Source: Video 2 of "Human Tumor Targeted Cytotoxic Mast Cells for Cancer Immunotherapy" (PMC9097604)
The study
The authors arm human mast cells, grown from fat or from peripheral blood, with a human IgE against the tumour antigen HER2/neu, which sits on the mast cells' high-affinity IgE receptor. They test how these cells interact with HER2/neu-positive breast cancer cells in culture and in mice.

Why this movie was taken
It is the co-culture with blood-derived mast cells sensitized with anti-HER2/neu IgE, added to adherent BT474-1261 human breast cancer cells, which grow in masses. Live-cell confocal time-lapse, single panel. Cancer cells were labelled with MitoTracker Red (apparently the orange here), mast cells with CellTracker Deep Red (display colour not stated for this movie). CellEvent Caspase-3/7 Green in the medium reports activated caspase-3/7, a sign of apoptosis. The BT474-1261 line also carries a luciferase/GFP vector. Printed labels run from Day 1 to Day 4; frame interval not given. Scale bar 100 µm.

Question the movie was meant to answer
What happens to the cancer cells over several days with these mast cells, and does caspase-3/7 signal change, when and where?

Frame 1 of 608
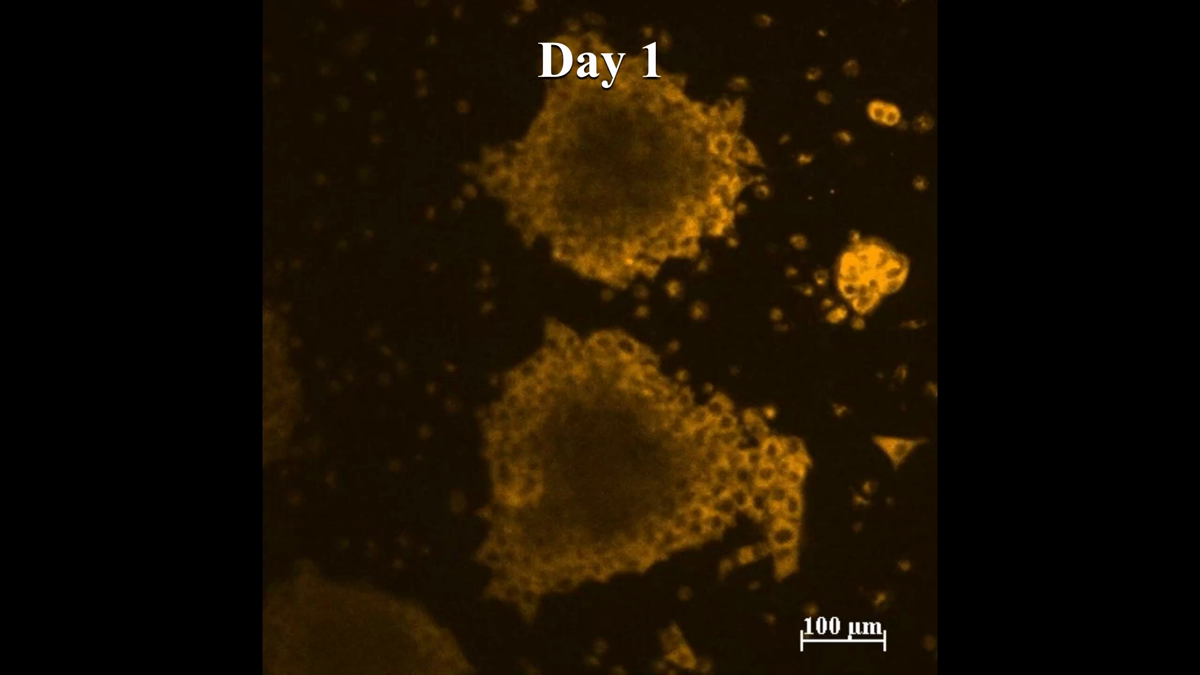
The BT474-1261 cells are growing as cohesive epithelial colonies a few hundred micrometres across. MitoTracker, which polarized mitochondria take up, fills their cytoplasm and leaves the nuclei dark, so the cells at the colony margins show as closely packed rings. The dim colony centres probably reflect piled-up cells lying outside the focal plane or poorly reached by dye, so they are not evidence of a dying core.

Small, rounded cells are scattered between the colonies, and some sit against their edges. Many are probably mast cells, although their signal resembles that of the cancer cells, so loose cancer cells or fragments cannot be excluded.

In mast cells generally, antigen that cross-links IgE on FcεRI signals through Lyn and Syk, triggering granule release within minutes and cytokine synthesis, including TNF, over hours. Here, HER2 densely displayed on a cancer cell could do the cross-linking. Released mediators such as TNF or granule proteases might then push the cancer cells toward caspase-3/7 activation, which is what the experiment tests.

For now the colonies look intact: their cells remain joined, and no distinct caspase-3/7 signal is visible. The line's GFP is not evident either, but it could complicate later readings of the caspase reporter.

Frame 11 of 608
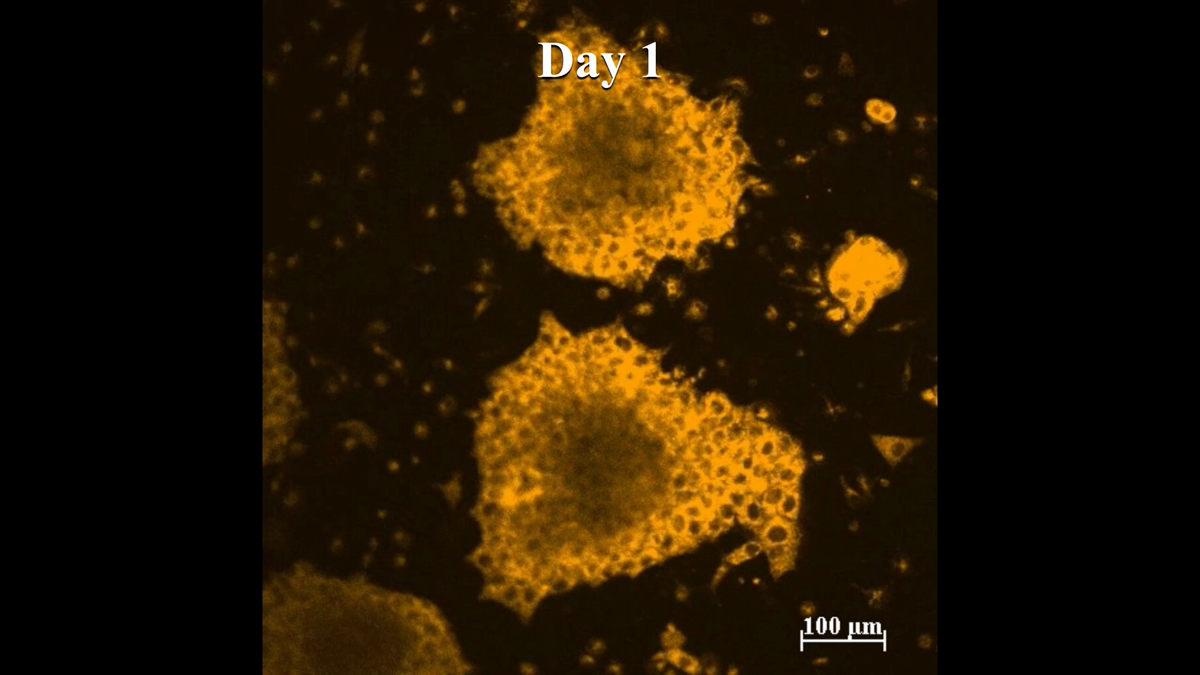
The cancer colonies remain cohesive and viable-looking, and their MitoTracker signal is now stronger. It rises in nearly every colony, including their dim interiors, while nuclei stay sharply excluded. Such a broad rise probably reflects continued dye loading or better focus; mitochondrial hyperpolarization is possible but cannot be separated from these. The partial filling-in of the centres supports the earlier view that they are not dead cores.

Many of the scattered small cells, round at first, now look angular or carry fine processes, including some beside the compact cluster and in the gap between the large colonies. They are probably settling, adhering and extending protrusions. Mast cells elsewhere spread and ruffle after FcεRI cross-linking, but contact with the dish could do the same, and sharper focus may reveal existing processes. Activation by HER2 is therefore not established.

No clear caspase-3/7 signal or colony break-up is visible, so any killing has not yet reached this stage.

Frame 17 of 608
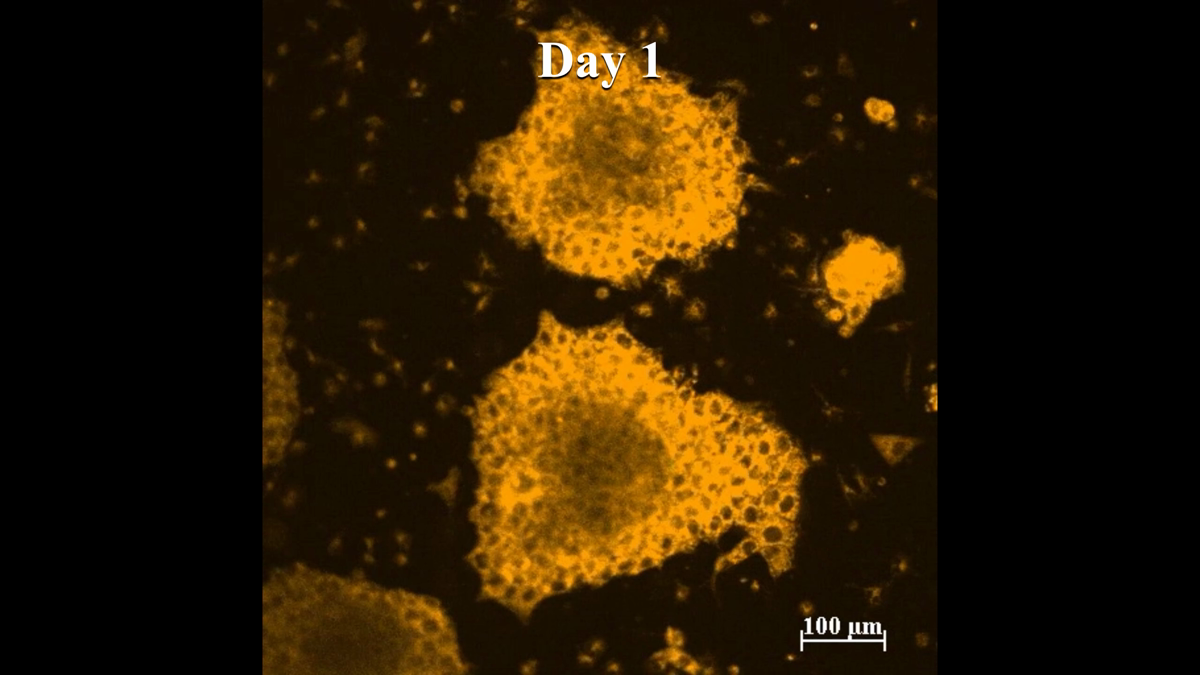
The cancer colonies are still holding together, with little sign of injury, while their margin cells make small adjustments. MitoTracker signal keeps rising, mostly in the dim interiors, because many margin cells already sit at the top of the display range. The scattered small cells brighten too, so the rise is shared by nearly every cell in the field and fits continued dye uptake, better focus or a change in gain. It cannot be read as mitochondrial hyperpolarization in the cancer cells.

At the larger colony's tapered end, the elongated cell now looks more continuous with its large neighbour, partly enclosing a gap. Nearby, a rounded margin cell blends into the sheet. Both suggest ordinary epithelial spreading and contact-making rather than detachment.

The compact cluster has a lumpier outline and covers slightly more area, as if its margin cells are starting to spread. Small cells still lie beside it, but without distinct caspase-3/7 signal this is not evidence of mast-cell attack.

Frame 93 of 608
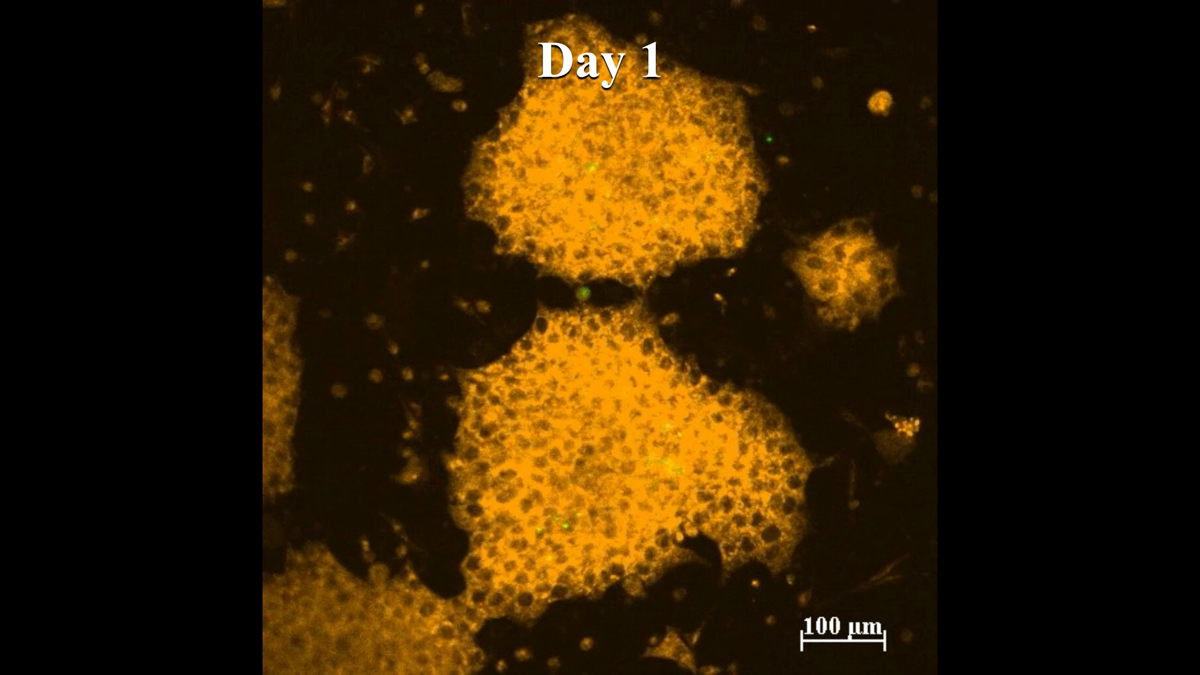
The cancer colonies are spreading and joining, while the first few cells show probable caspase-3/7 activation. Interior cells gradually become resolvable around dark nuclei, which fits domed colonies flattening into the focal plane and again argues against dead cores. The compact cluster opens into a wider, dimmer sheet, as expected of cells that gain grip on the dish. The lower large colony meets its neighbour at one corner, and a thin bridge forms toward the upper colony, as expected of cells that re-form junctions on contact.

A few caspase-reporter spots appear inside both large colonies, those in the upper one fainter, and they do not spread to the cells around them. In the gap between the large colonies, a rounded cell that was already there gradually gains signal, which sharpens into a compact spot and then, at the last time point, weakens and spreads through a swollen body. That fits an apoptotic cell losing its integrity, but whether it is a mast cell or a loose cancer cell is unclear. CellEvent dye binds DNA once caspase-3/7 cleaves it, so these are probably isolated apoptotic cells, though GFP could contribute to the diffuse patches. Such sparse signal could be ordinary turnover. Many loose small cells now look rounder, with fewer processes, so their earlier spreading was not sustained.

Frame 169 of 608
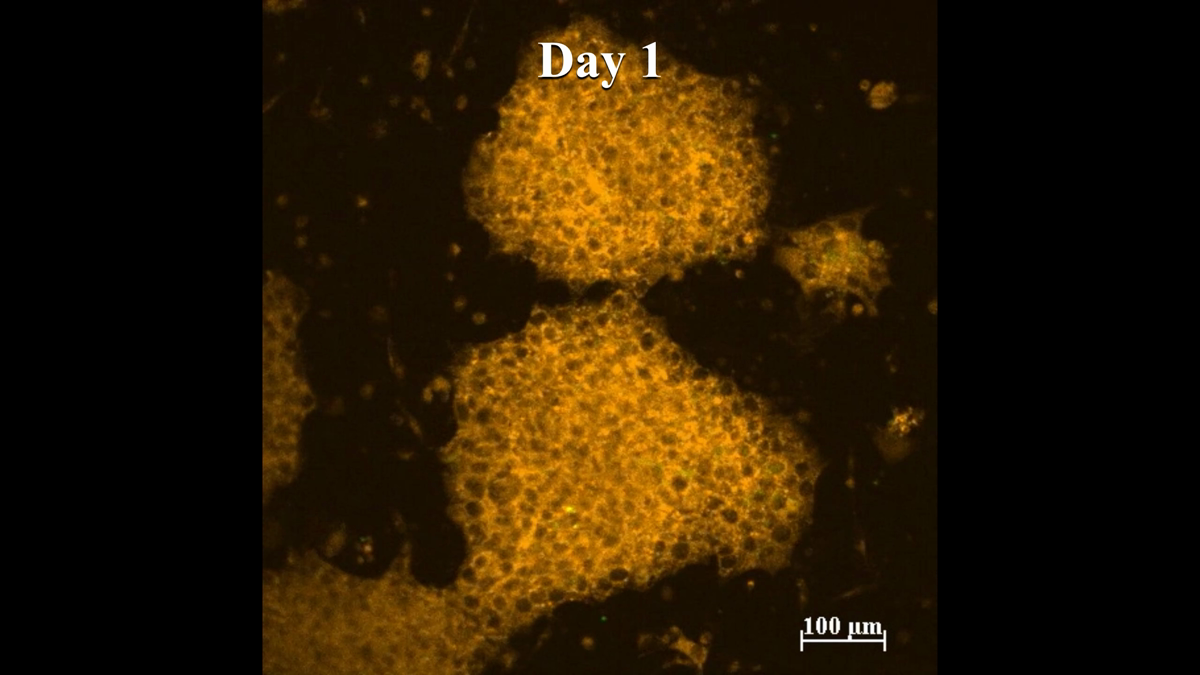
The large cancer colonies keep closing gaps and joining, while caspase-3/7 activation stays sparse and even dwindles inside them. Cells in the lower colony fill the notch along its underside, and its tip narrows the gap to the upper colony, so adhesion and spreading still work.

MitoTracker signal now falls steadily across the colonies, including regions without caspase signal. Some loose cells dim too, so bleaching or dye loss is probable; broad depolarization cannot be excluded, but the cells keep their junctions and clear nuclear outlines.

The lower colony's caspase-reporter spots fade to roughly a third of their summed signal and the upper colony's almost disappear, more than the one-fifth loss of MitoTracker. Corpses leaving the focal plane, leakage of dead nuclei and bleaching could all contribute; spread of death within the colonies is not seen, apart from faint new signal in the lower colony's side lobe. The compact cluster gains weak signal in the second half of the interval as its margin becomes spiky and rounded cells sit along its lower edge. This may be early stress in a small, exposed group, though GFP could add to it and mast-cell contact is unproven. The swollen reporter-positive cell in the gap is gone by the next time point, probably because it burst, detached or left focus.

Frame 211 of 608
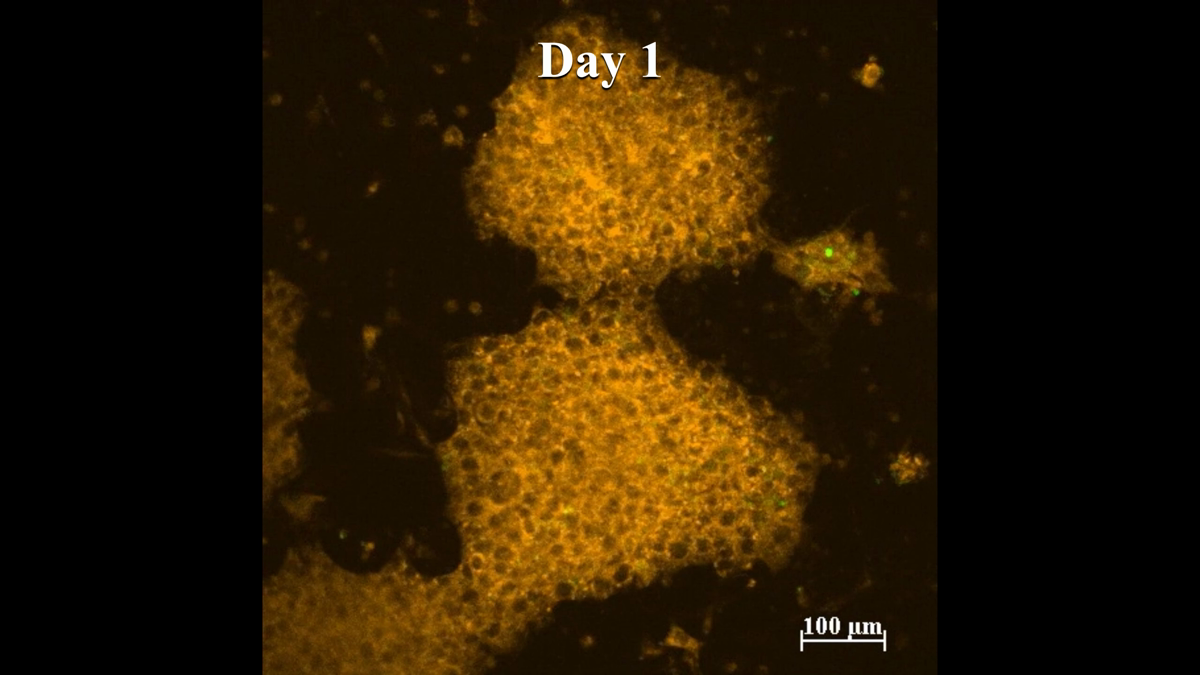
The small cluster now contains the clearest probable apoptosis so far: one cell's caspase-3/7 signal sharpens from a faint patch into a compact, nucleus-sized spot late in the interval. This fits cleaved dye binding DNA in a shrunken nucleus better than cytoplasmic GFP, though GFP may still explain the surrounding haze. A second, smaller spot appears on the cluster's lower edge.

The cluster also narrows as its lower edge draws in, while a thin process reaches the upper colony and thickens into a bridge, so neighbouring cells still adhere and pull. Rounded cells remain nearby, but no mast-cell contact with the dying cell can be identified. Toxic mediators or spontaneous death in a small, exposed group are both possible.

The two large colonies fuse across a broad neck, showing their junction-forming machinery still works. The lower colony's original reporter spots fade while one in its side lobe becomes distinct, so death there stays sporadic. MitoTracker declines slightly further without colony break-up.

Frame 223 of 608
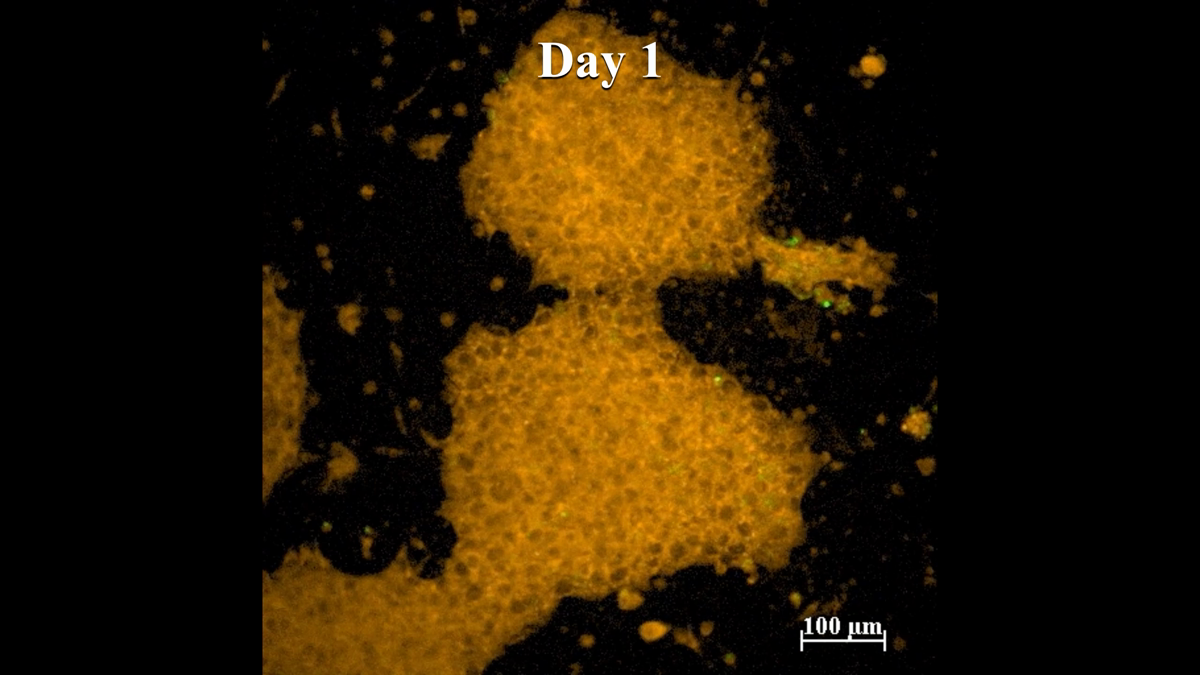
The small cluster is now joined to the upper cancer colony: its thin bridge has become a broad cellular connection, so adhesion and traction still work beside dying cells. The field changes abruptly here, just as the label turns to Day 2, probably across a recording gap, so the widening itself was not seen. The compact caspase-3/7 spot inside the cluster is gone, while a bright one now sits among rounded cells on the ragged lower edge. Epithelia often squeeze out apoptotic cells, so the dying cell may have been expelled there. But a smaller spot already lay along that edge, and the first cell could simply have detached or left focus during the unseen time.

Reporter signal also appears on the cluster's upper edge and at one point on the lower colony's margin. Death remains sparse, now mostly at exposed edges, and the fused colonies stay cohesive.

Colonies and loose cells brighten together, the background darkens and the nuclei stand out less, all in one step, so changed imaging probably explains it, not mitochondrial repolarization. The same change may reveal more rounded loose cells; it does not establish mast-cell recruitment or activation.

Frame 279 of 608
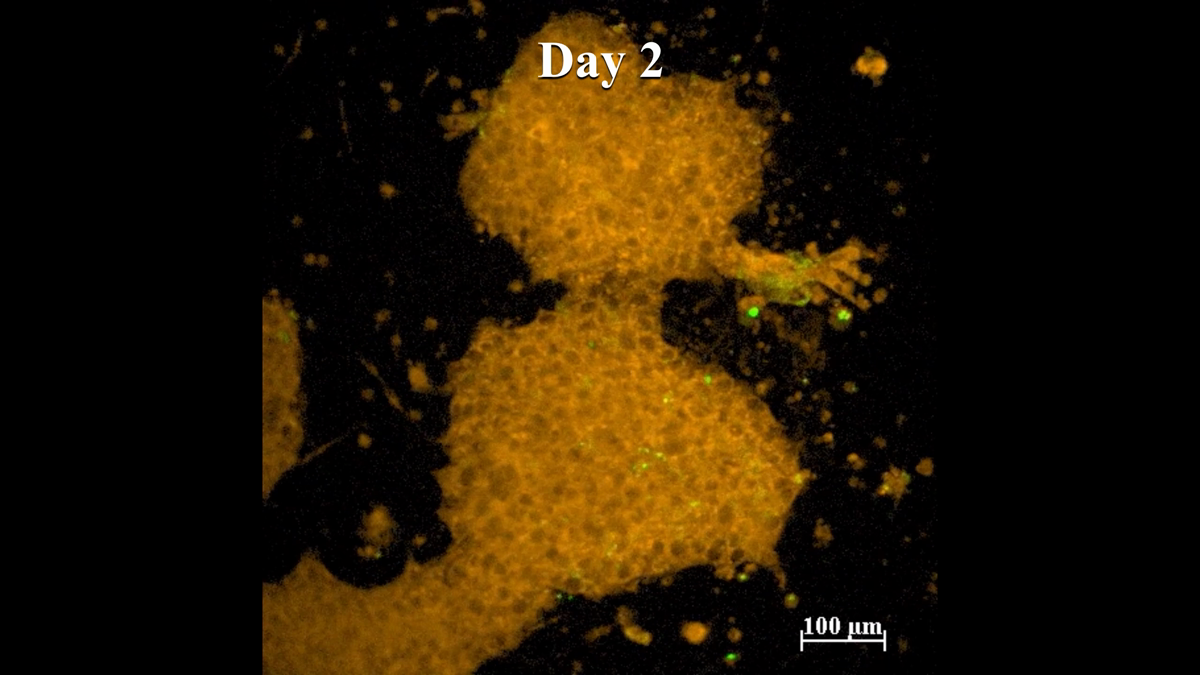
Caspase-3/7 activation is now strongest in the small cluster, which is dying and fraying while still attached to the upper colony. A reporter spot appears early on its lower edge, brightens steadily and moves clear of the cluster in a rounded cell. Farther out, several spots resolve into one rounded cell holding a clump of bright pieces. That fits apoptotic nuclear fragmentation and shedding, though neighbouring dying cells could look similar. Diffuse signal spreads through the cluster's body, from early caspase activity or GFP, while its outer end splits into strands, as if cells are contracting and losing lateral junctions.

The large colonies hold their broad junction, but small reporter specks gather inside the lower one late in the interval, and its tip draws back slightly. An elongated loose cell or group reaches the upper colony's far margin, where faint diffuse signal was already present and strengthens, so the contact did not start it.

Mast-cell mediators could be spreading the death, but exposed or poorly attached cells may simply be failing first.

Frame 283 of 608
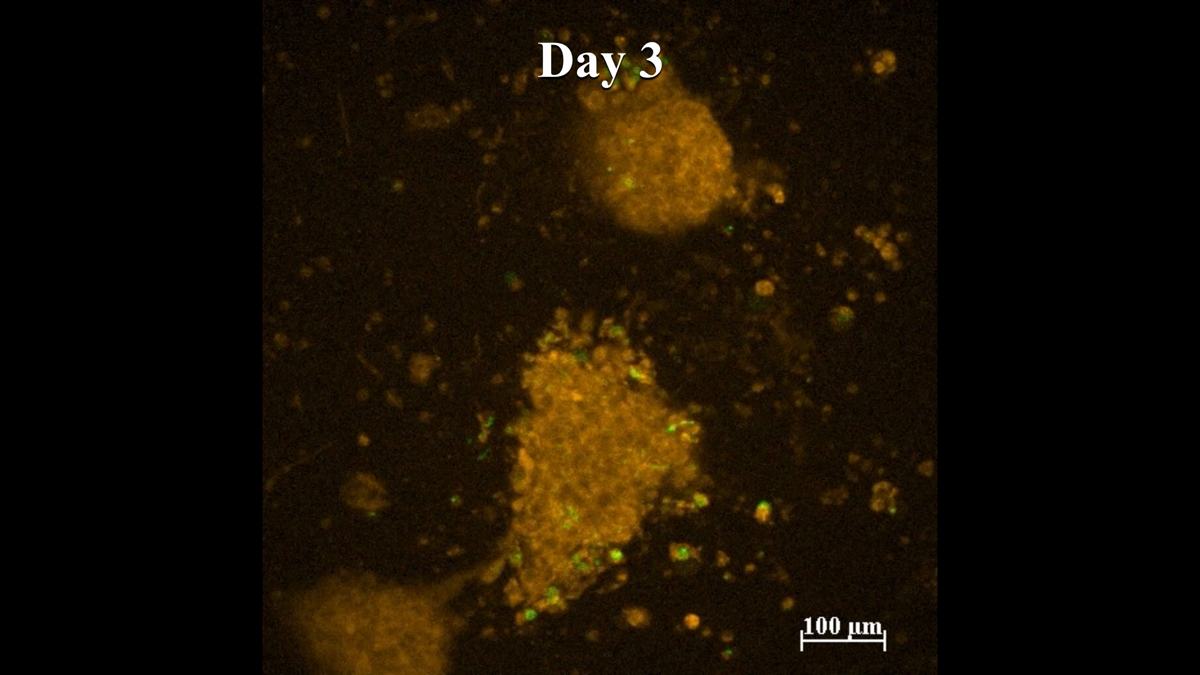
The large cancer colonies have now lost their spread form and pulled apart, so the damage is no longer confined to the small cluster. Loose cells and a fibre lie where they were, so the colonies themselves retracted. The change coincides with the switch to Day 3, probably across a recording gap, so its speed and any role of handling are unknown.

The upper colony has drawn into a smooth, domed mass, suggesting its cells kept their mutual adhesion while losing grip on the dish. The lower colony has shrunk and sheds rounded cells from ragged edges, where caspase-3/7 signal concentrates; a strand still ties it to its retracted neighbour. Only scattered rounded cells remain where the small cluster was.

Retraction exceeds reporter signal, and MitoTracker persists, so detachment may precede apoptosis in many cells. Mast-cell proteases or TNF might loosen adhesion, but this movie cannot show that. Exposed position alone now explains the injury poorly.

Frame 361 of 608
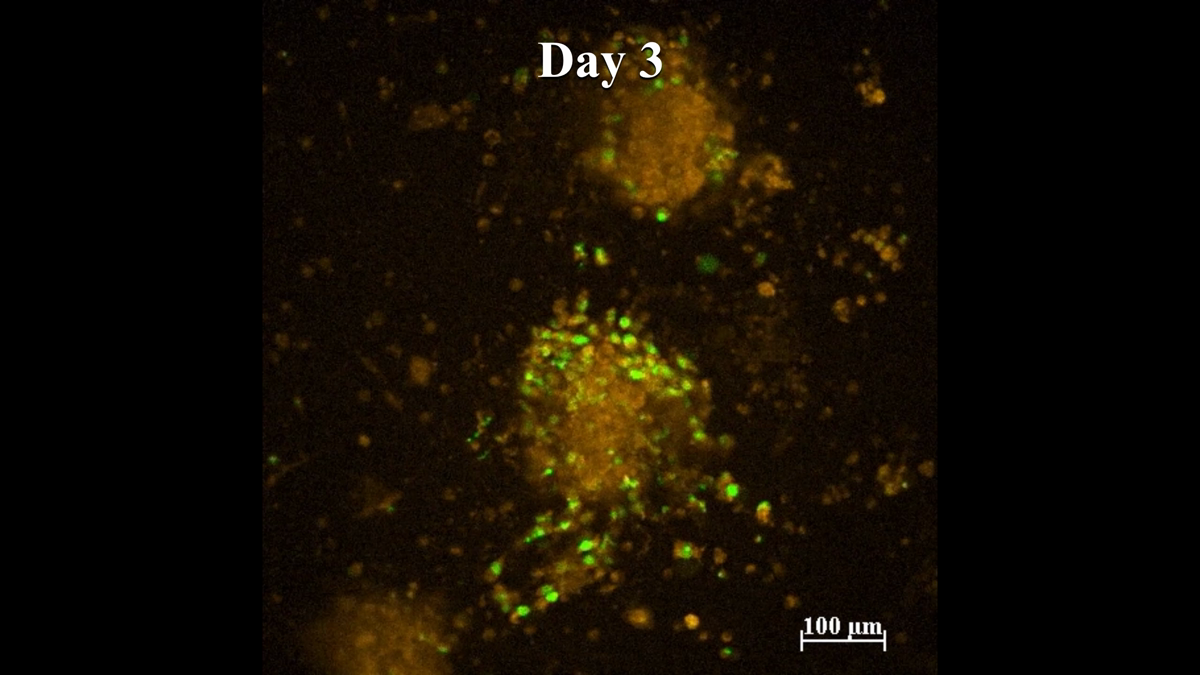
The lower cancer colony is breaking down, with caspase-3/7 activation passing from isolated cells to most of its margin. The strand to its neighbour is lost first. The colony's body then draws away from its lower end, leaving separated, rounded cells. A gap also opens behind the upper rim, but it fills again within a few time points, so there the body recoiled or slipped out of focus only briefly. Many rim cells loosen while nearly reporter-negative and gain compact, nucleus-sized signal only later, with the steepest rise in mid-interval. This order supports detachment before apoptosis, as in anoikis, where epithelial cells die after losing integrin survival signals. Death ligands such as TNF acting from outside could produce the same rim-first pattern.

The signal then appears in scattered interior cells, while the core loses cellular detail, probably by doming out of focus. GFP cannot easily explain so many new compact spots.

The upper colony follows more weakly, with signal first beside the attached cell group and later around its rim. Many loose cells stay reporter-negative, so death is not uniform, but neither their identity nor mast-cell causation is established.

